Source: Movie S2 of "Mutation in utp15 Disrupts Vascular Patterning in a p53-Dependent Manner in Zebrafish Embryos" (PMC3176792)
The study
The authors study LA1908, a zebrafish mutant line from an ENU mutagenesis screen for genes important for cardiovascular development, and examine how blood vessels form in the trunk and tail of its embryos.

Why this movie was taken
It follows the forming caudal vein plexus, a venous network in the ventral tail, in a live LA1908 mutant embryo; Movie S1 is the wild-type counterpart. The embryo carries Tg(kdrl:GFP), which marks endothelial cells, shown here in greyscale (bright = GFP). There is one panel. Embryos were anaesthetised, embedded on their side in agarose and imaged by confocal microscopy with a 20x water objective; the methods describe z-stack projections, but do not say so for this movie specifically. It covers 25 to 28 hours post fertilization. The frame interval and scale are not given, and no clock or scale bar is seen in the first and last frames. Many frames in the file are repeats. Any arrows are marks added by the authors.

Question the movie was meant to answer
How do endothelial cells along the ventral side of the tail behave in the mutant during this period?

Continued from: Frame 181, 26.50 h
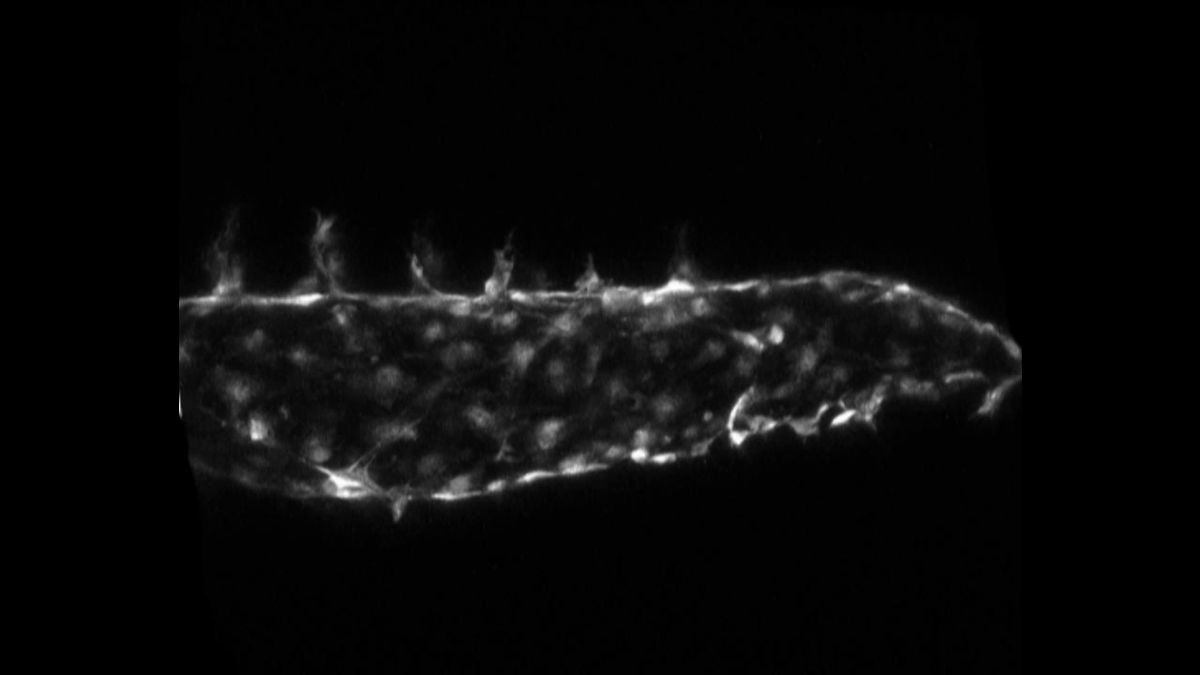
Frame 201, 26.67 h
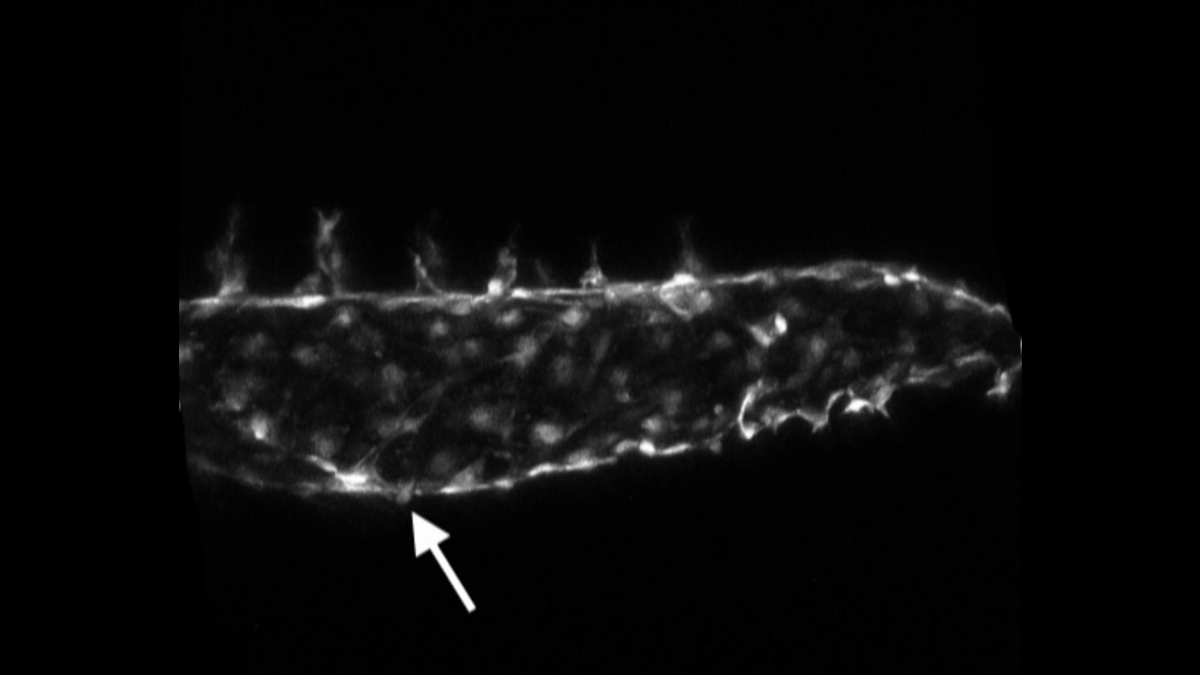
The ventral endothelial protrusion is withdrawing rather than maturing into a sprout. The tapered process has shortened in one recorded step to a small, dimmer knob at the arrow, almost level with the chain. No cell body has followed it out, so my 26.50 h reading of it as the best sprout candidate now looks too optimistic. The cell probably extended without anchoring, or lacked a sustained ventral cue, and then pulled back; weak BMP signalling is one possible but untested cause. Tilt or focus could exaggerate the shortening.

The chain beside it now runs more continuously, weakening the idea that contacts there were loosening. Just tailward, a cell has formed a peak pointing into the tail, and the oblique inner cord shows clearer strands between its cells, so extension and alignment inside the tail continue.

Toward the tip, ventral cells form arches with pointed ends around pockets still open ventrally, while the process at the tip has shortened. Dorsal sprouts persist, the second with a forked tip.

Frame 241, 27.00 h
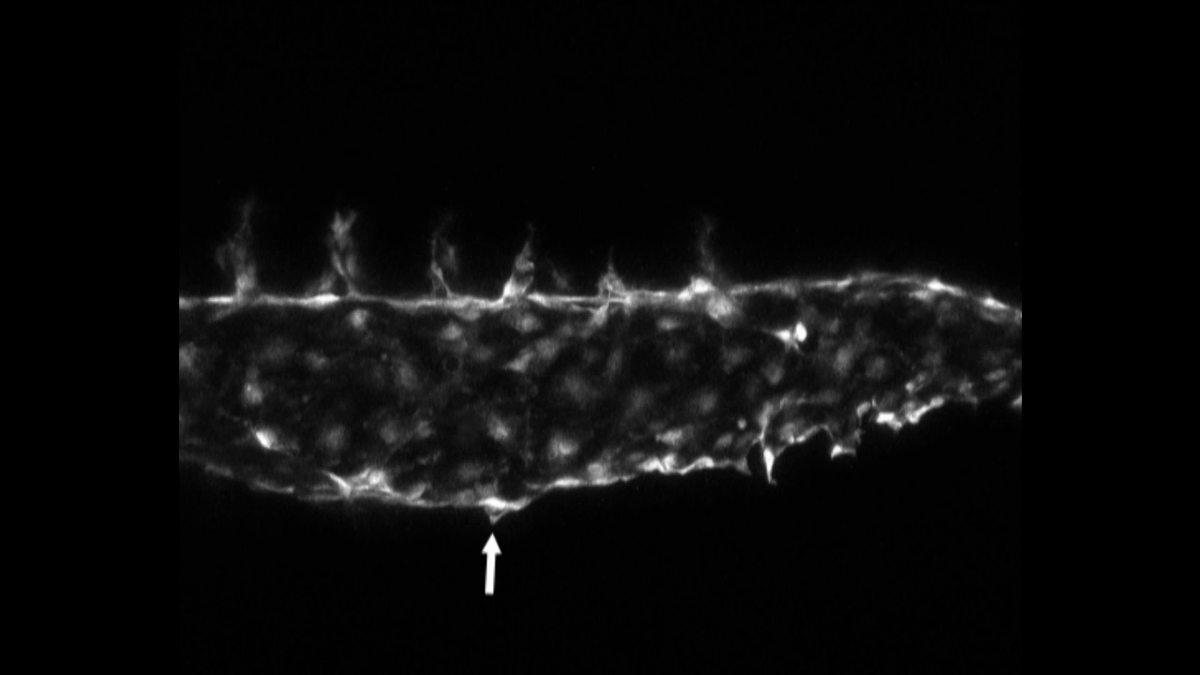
The earlier ventral protrusion has fully withdrawn, and a different endothelial cell is now probing. By 26.94 h the knob marked at 26.67 h no longer projected beyond the chain; at its site an oblique process points into the tail instead, and it is still there now. That cell may have redirected its protrusion inward rather than simply fallen quiet. In the next recorded step, a pointed process appeared farther tailward, at the newly placed arrow, below the cell that had peaked into the tail. Two thin strands converge at its tip, suggesting a filopodium-bearing or membrane-spread protrusion, while its bright base remains in the chain. This supports serial, unsustained probing rather than an inability to protrude, but the new process must be followed to see whether it lasts.

Nearer the tip, the cell forming an arch has drawn out a longer ventral spike, with a strand still running inward. Its brightest, thickest part now sits in the spike itself, so it rivals the marked process as a sprout candidate, although the adjacent pockets remain open ventrally.

The oblique inner cord was clear at 26.94 h but now looks interrupted, through loosening or the tail's shift in focus. Dorsal sprouts persist, and the third and sixth from the trunk side have lengthened slightly since 26.67 h.

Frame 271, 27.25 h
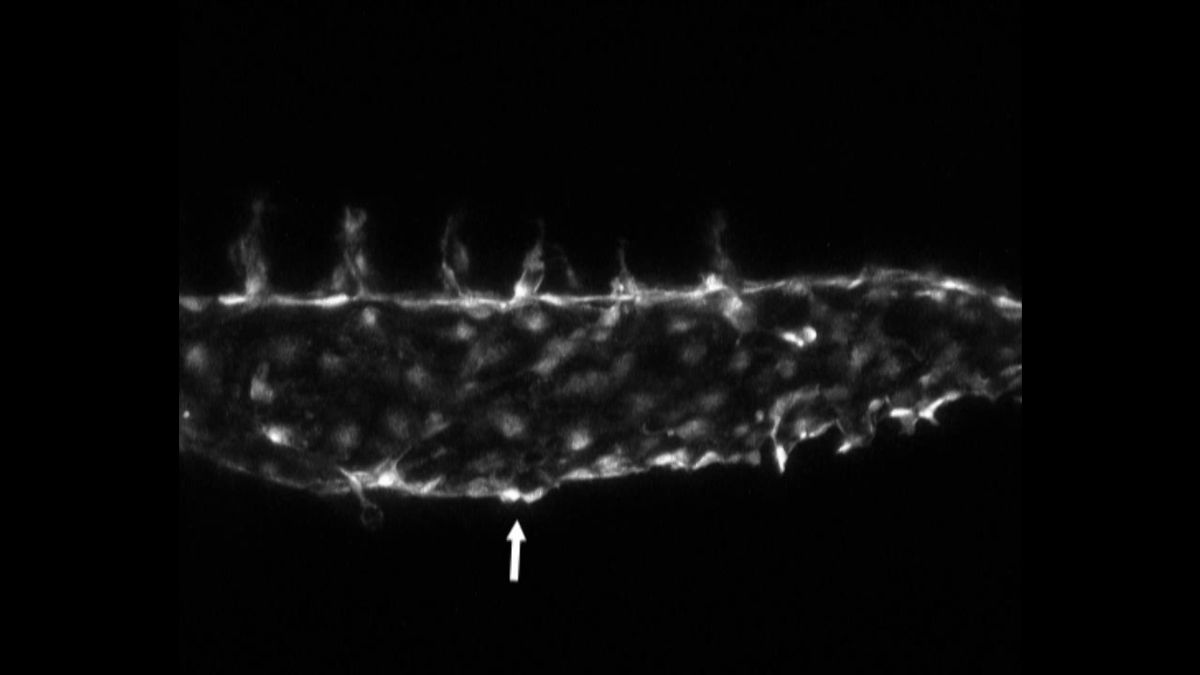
The second marked protrusion has also withdrawn, and a third ventral site is now probing. In one recorded step, the pointed process with its converging strands collapsed, leaving a compact, two-lobed bright cell in the chain at the arrow. The cell body never left, so this again fits extension without lasting anchorage.

Farther trunkward, at the trunkward end of the bright ventral group, an oblique process that previously stopped at the chain has pushed across it. Its inner end still lies inside the tail, and beyond the margin it forms a thin stalk ending in a dim-centred ring. The ring could be a swollen, bleb-like tip or a loop of fine processes; either way, it is an extension without a cell body, not a plexus loop.

From the main body of the group, a thin strand runs obliquely inward toward the elongated inner cells, so the cord's interruption at 27.00 h was probably partly a focus effect. Nearer the tip, the long ventral spike persists and neighbouring cells bear sharper or forked points, but their pockets stay open. Dorsally, angiogenesis continues rather than pausing: the third sprout has lengthened by nearly a fifth since 27.00 h and the fifth has a longer tip, while the tallest has gained little.

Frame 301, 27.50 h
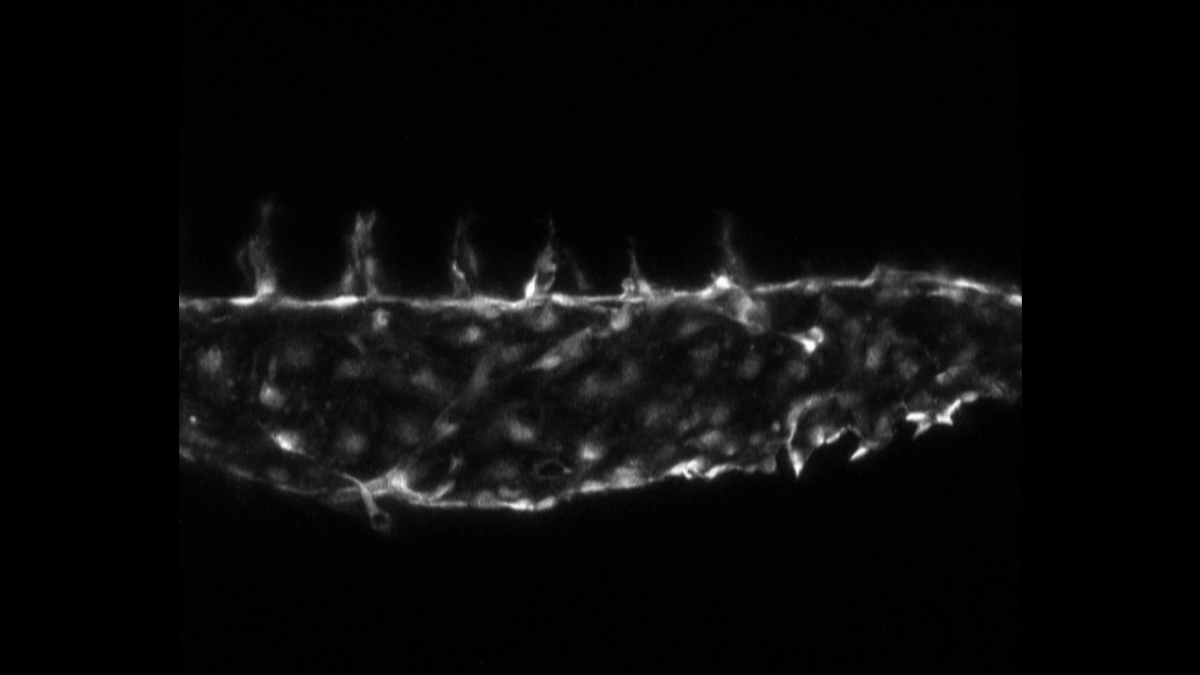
The trunkward ventral protrusion is being reinforced while the marked cell settles back into the axial chain. The former thin stalk is now thicker and brighter, still tipped by a dim-centred ring, as if the cell were moving more membrane and cytoplasm into it. That makes it a stronger sprout candidate than at 27.25 h, though its bright base stays in the chain and it has met no neighbour. The two-lobed cell previously at the arrow has flattened along the axis, completing that withdrawal.

Inside the tail, the oblique cord now runs almost continuously from this ventral group to the dorsal endothelium, supporting a real alignment of cells that focus had partly hidden. A small GFP-outlined ring has become clear just inside the mid-tail chain; it could be a vacuole, a small lumen or encircling processes, but it is not a ventral loop.

Nearer the tip, the long spike persists and its pocket stays open, while the link to the next tailward cells looks broken or out of focus. Dorsal sprouts show little net growth.

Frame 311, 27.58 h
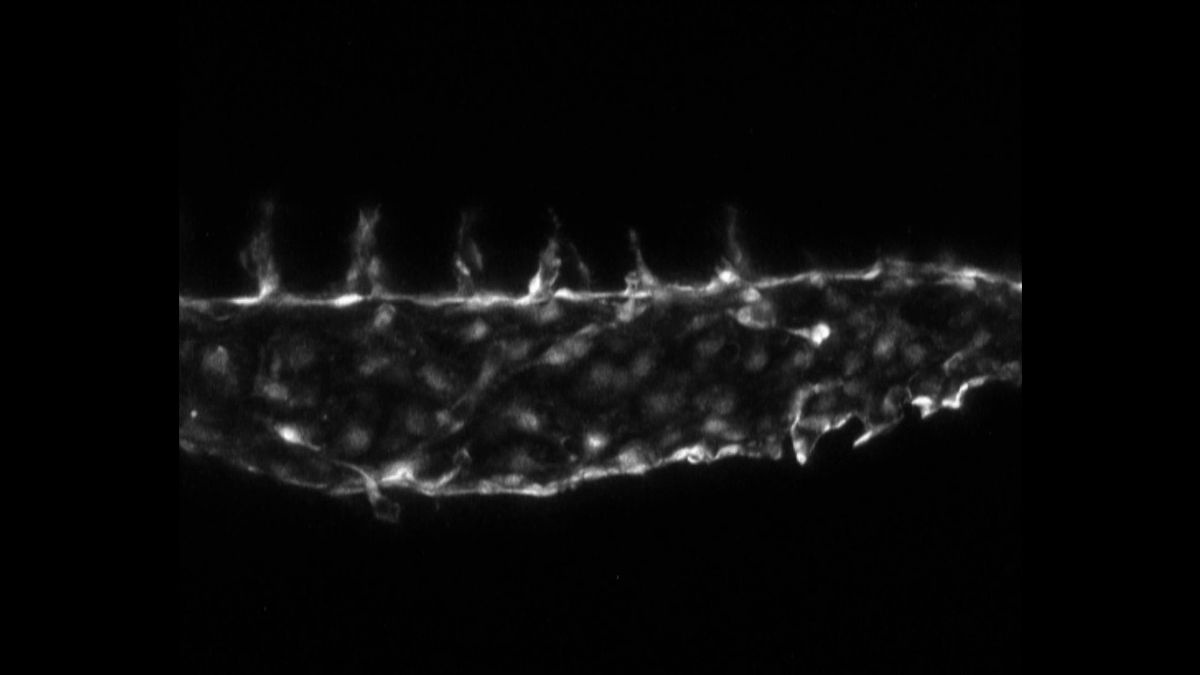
The trunkward ventral protrusion persists but has stopped gaining. Its overall reach is unchanged, but the solid stalk is shorter and its ringed tip has become larger and boxier, as if membrane were shifting from the stalk into the tip. The reinforcement I described at 27.50 h has therefore not carried it farther. A strand now runs from its inner end, across the chain, toward the spindle-shaped cell inside the tail. The stalk may therefore belong partly to that inner cell rather than only to the bright ventral group. No cell body has moved out.

Toward the tip, the long spike persists, somewhat blunter, and its pocket remains open. Its tailward neighbour has stretched toward the next cells, whose forked points have flattened into a smoother edge. This again favours axial contact over ventral advance.

The small mid-tail ring is reduced to a faint arc, so it was short-lived or left focus and is weak evidence for a lumen. The inner cord's elongated cell reaches closer to the dorsal endothelium, while a nearby bright inner cell has rounded up. Dorsally, the fifth and sixth sprouts have lengthened again while the tallest is nearly unchanged, so growth is now mainly at the tailward end of the series.

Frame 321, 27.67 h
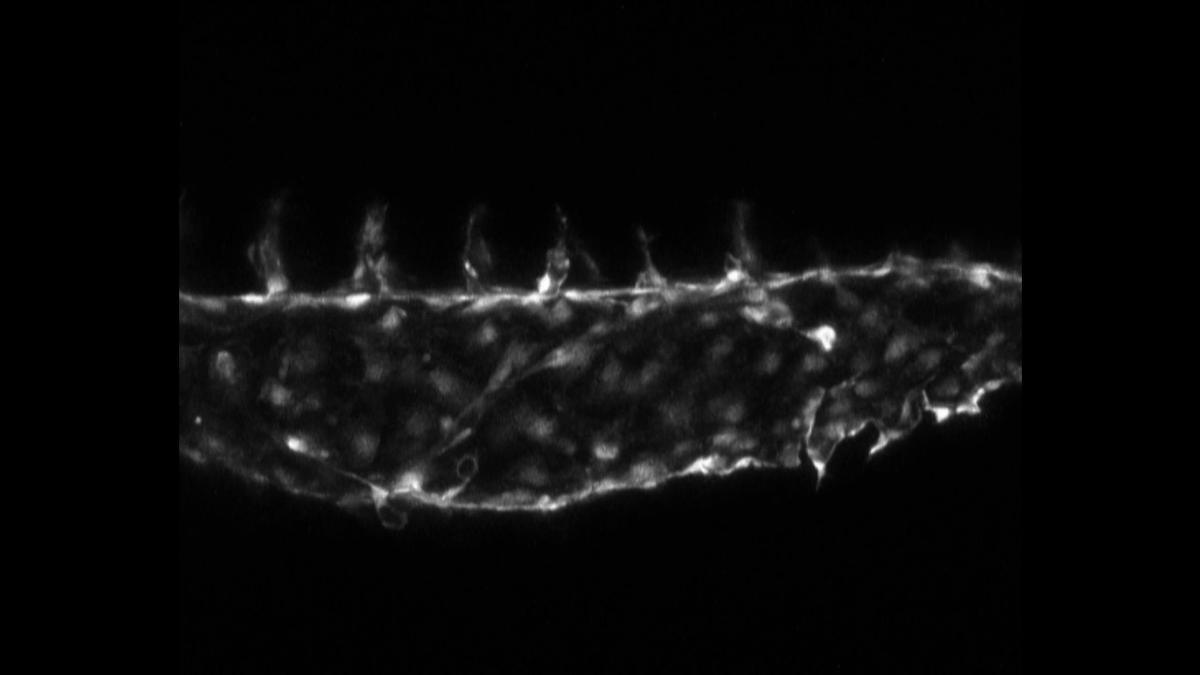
The trunkward ventral protrusion is now drawing back. Its stalk has shortened in one recorded step, so the ring, rounder again, sits just beneath a broad, bright triangular base in the chain. No cell body has moved out, repeating the pattern of extension without anchorage, although a slight ventral shift of the margin could exaggerate the shortening. A strand still links that base to the inner spindle-shaped cell.

Just tailward, a hooked inward process now ends in a similar small ring. Ring-tipped extensions on both sides of the chain suggest swollen or looped protrusion tips rather than lumens.

Inside the tail, two elongated cells converge into one sharper oblique cord running almost continuously from the ventral group to the dorsal endothelium, strengthening the case for real alignment, though better focus may contribute.

Nearer the tip, the long spike has sharpened into a thin ventral point, so its blunting did not mark withdrawal. Its neighbour's tailward strand now curves inward toward the next cells, but the pockets stay open ventrally. Dorsal sprouts persist.

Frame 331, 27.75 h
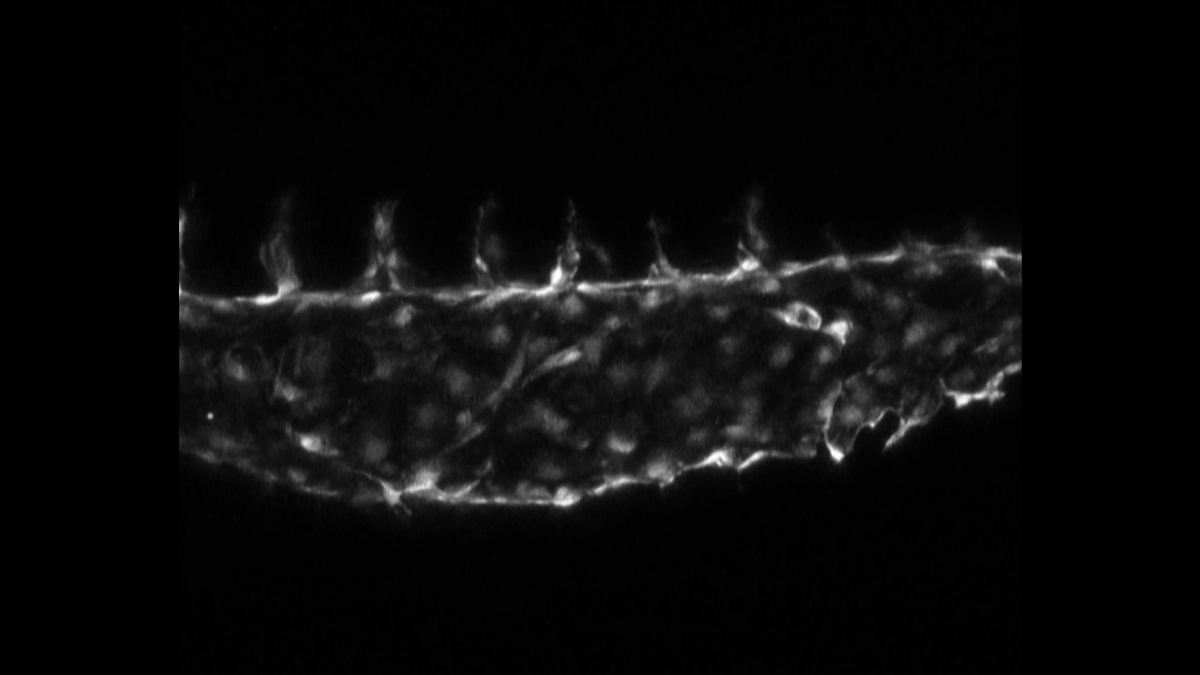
Two ventral endothelial protrusions have pulled back in the same recorded step. The trunkward ring-tipped process has collapsed, leaving short, thin points beneath its bright base, which stays in the chain. Just tailward, the inward ring is gone too, leaving a plain pointed process. This short life fits looped or swollen membrane at protrusion tips better than lumens.

Nearer the tip, the long spike has lost its thin point and ends in a bright, blunt foot, so its cell is still extended but not advancing. Its neighbour keeps an oblique ventral process, and the pocket between them remains open. The neighbour's tailward strand now almost meets the next cells, which themselves form a more continuous band, again favouring axial contact.

Inside the tail, a GFP-outlined cell with a dim centre now lies closer to the bright inner cell, by migration or drift, though sharper focus contributes. The oblique cord's ends are fainter, so its continuity remains uncertain. Dorsal sprouts persist.

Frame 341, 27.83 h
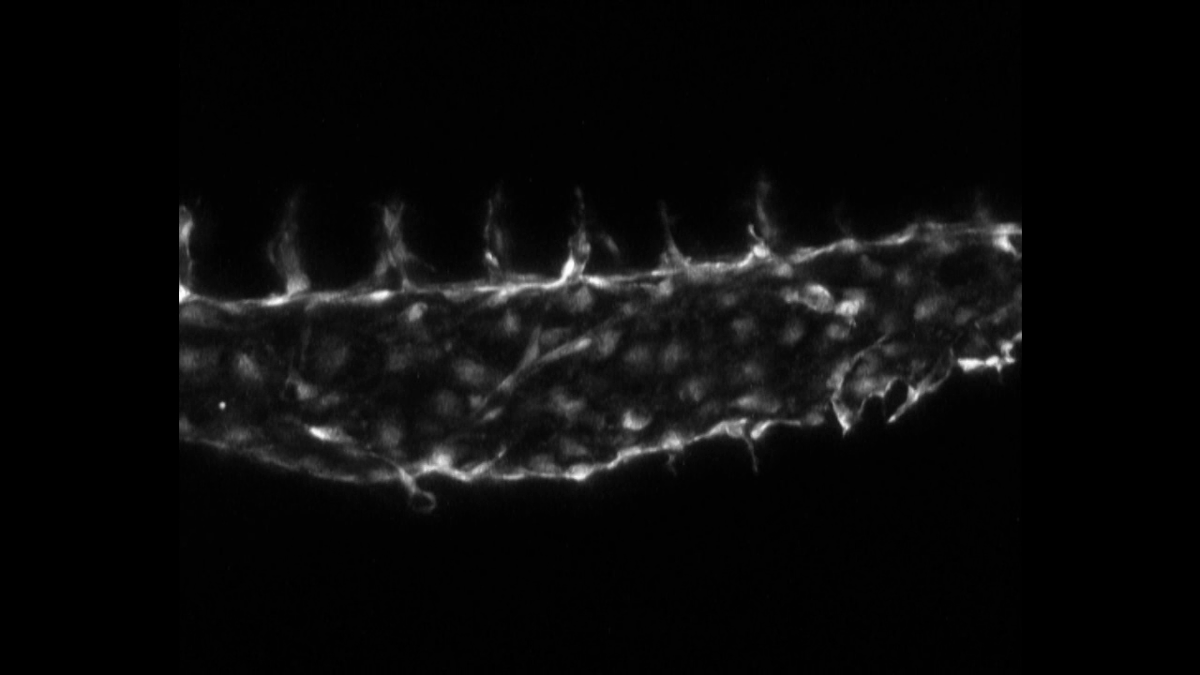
Ventral endothelial cells have launched a new round of probing, still without leaving the chain. The trunkward cell, whose ring-tipped process had collapsed at 27.75 h, has in one recorded step extended a stalk with a dim-centred ring again, from the same bright base. This site therefore cycles between extension and withdrawal rather than shutting down, although a focus change could have hidden part of the process before. In the mid-tail, a cell that bore only a small point now has a long, slender, filopodium-like ventral process, and a shorter one hangs from the chain just trunkward. Their speed and thinness suggest actin-driven extension; neither carries a cell body.

Nearer the tip, the long spike's bright foot has thinned to a point, while its inward strand arches farther dorsally. The arch between it and its neighbour is now split into two pockets: a faint strand drops from the arch to the tip of the neighbour's oblique process, so the tailward pocket is closed off in this view. It is the nearest approach to a ventral loop so far, but so thin a filopodium-like contact may not last, and overlap at different depths could mimic it. The neighbour's tailward strand still stops just short of the next cells, so that contact remains unproven. Dorsal sprouts persist, the third with a fine side process near its base.

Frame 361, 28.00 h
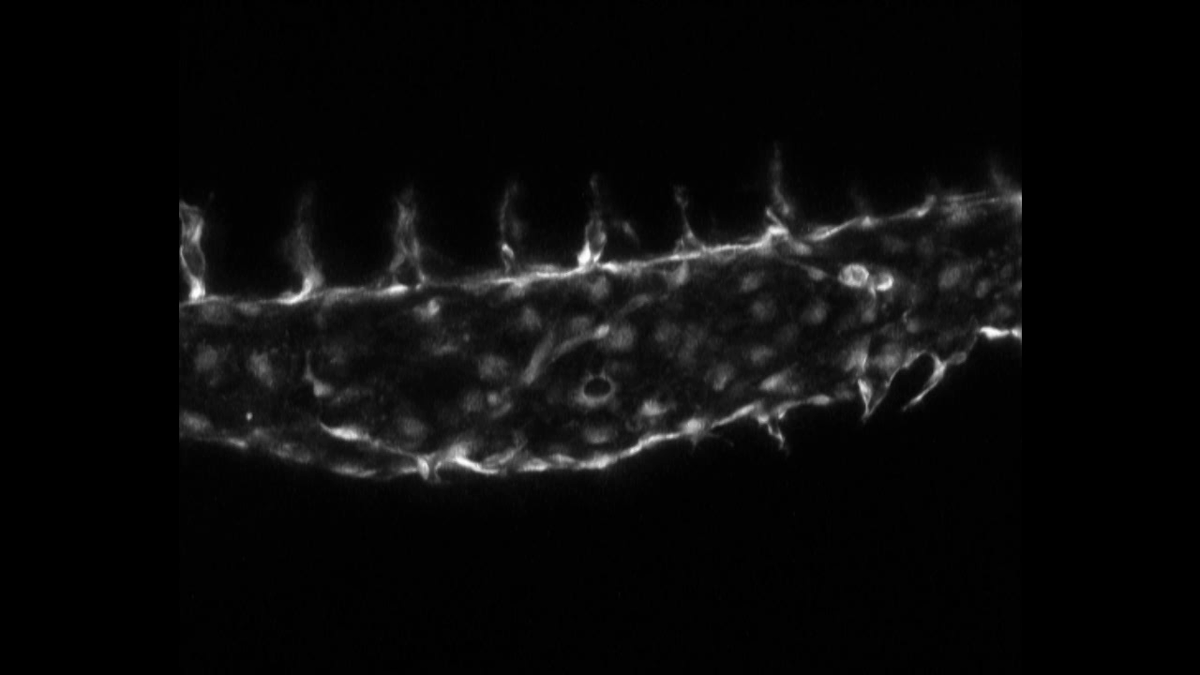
The trunkward ventral cell has completed another failed cycle: its ring-tipped process dims by 27.92 h and then collapses to a short stub, with the base still in the chain. The mid-tail cell's slender process first kinks, then ends shorter with side branches, so filopodium-like probing continues without a cell body following.

Nearer the tip, the contact that had closed off a pocket does not hold. At 27.92 h only a dim side process curves partly beneath it, and by 28.00 h the pocket has become one longer bay, open ventrally. The long spike stays pointed, and a strand from its tip curves up and over to its neighbour's drawn-out process. The neighbour's tailward strand now appears to reach the next cells, suggesting axial contact.

Inside the mid-tail, one rounded cell near the chain has a dark centre at 27.92 h, and another shows a larger one with fine radiating points at 28.00 h. These could be vacuoles or small gaps through the vein wall seen face-on. The cord's ends have faded, perhaps through focus.

Dorsal sprouts have kept growing, the sixth most clearly. By 28 h, no ventral sprout has made a sustained advance or kept a loop closed. This favours impaired ventral migration over lost protrusiveness, though this movie cannot exclude delay beyond 28 h.

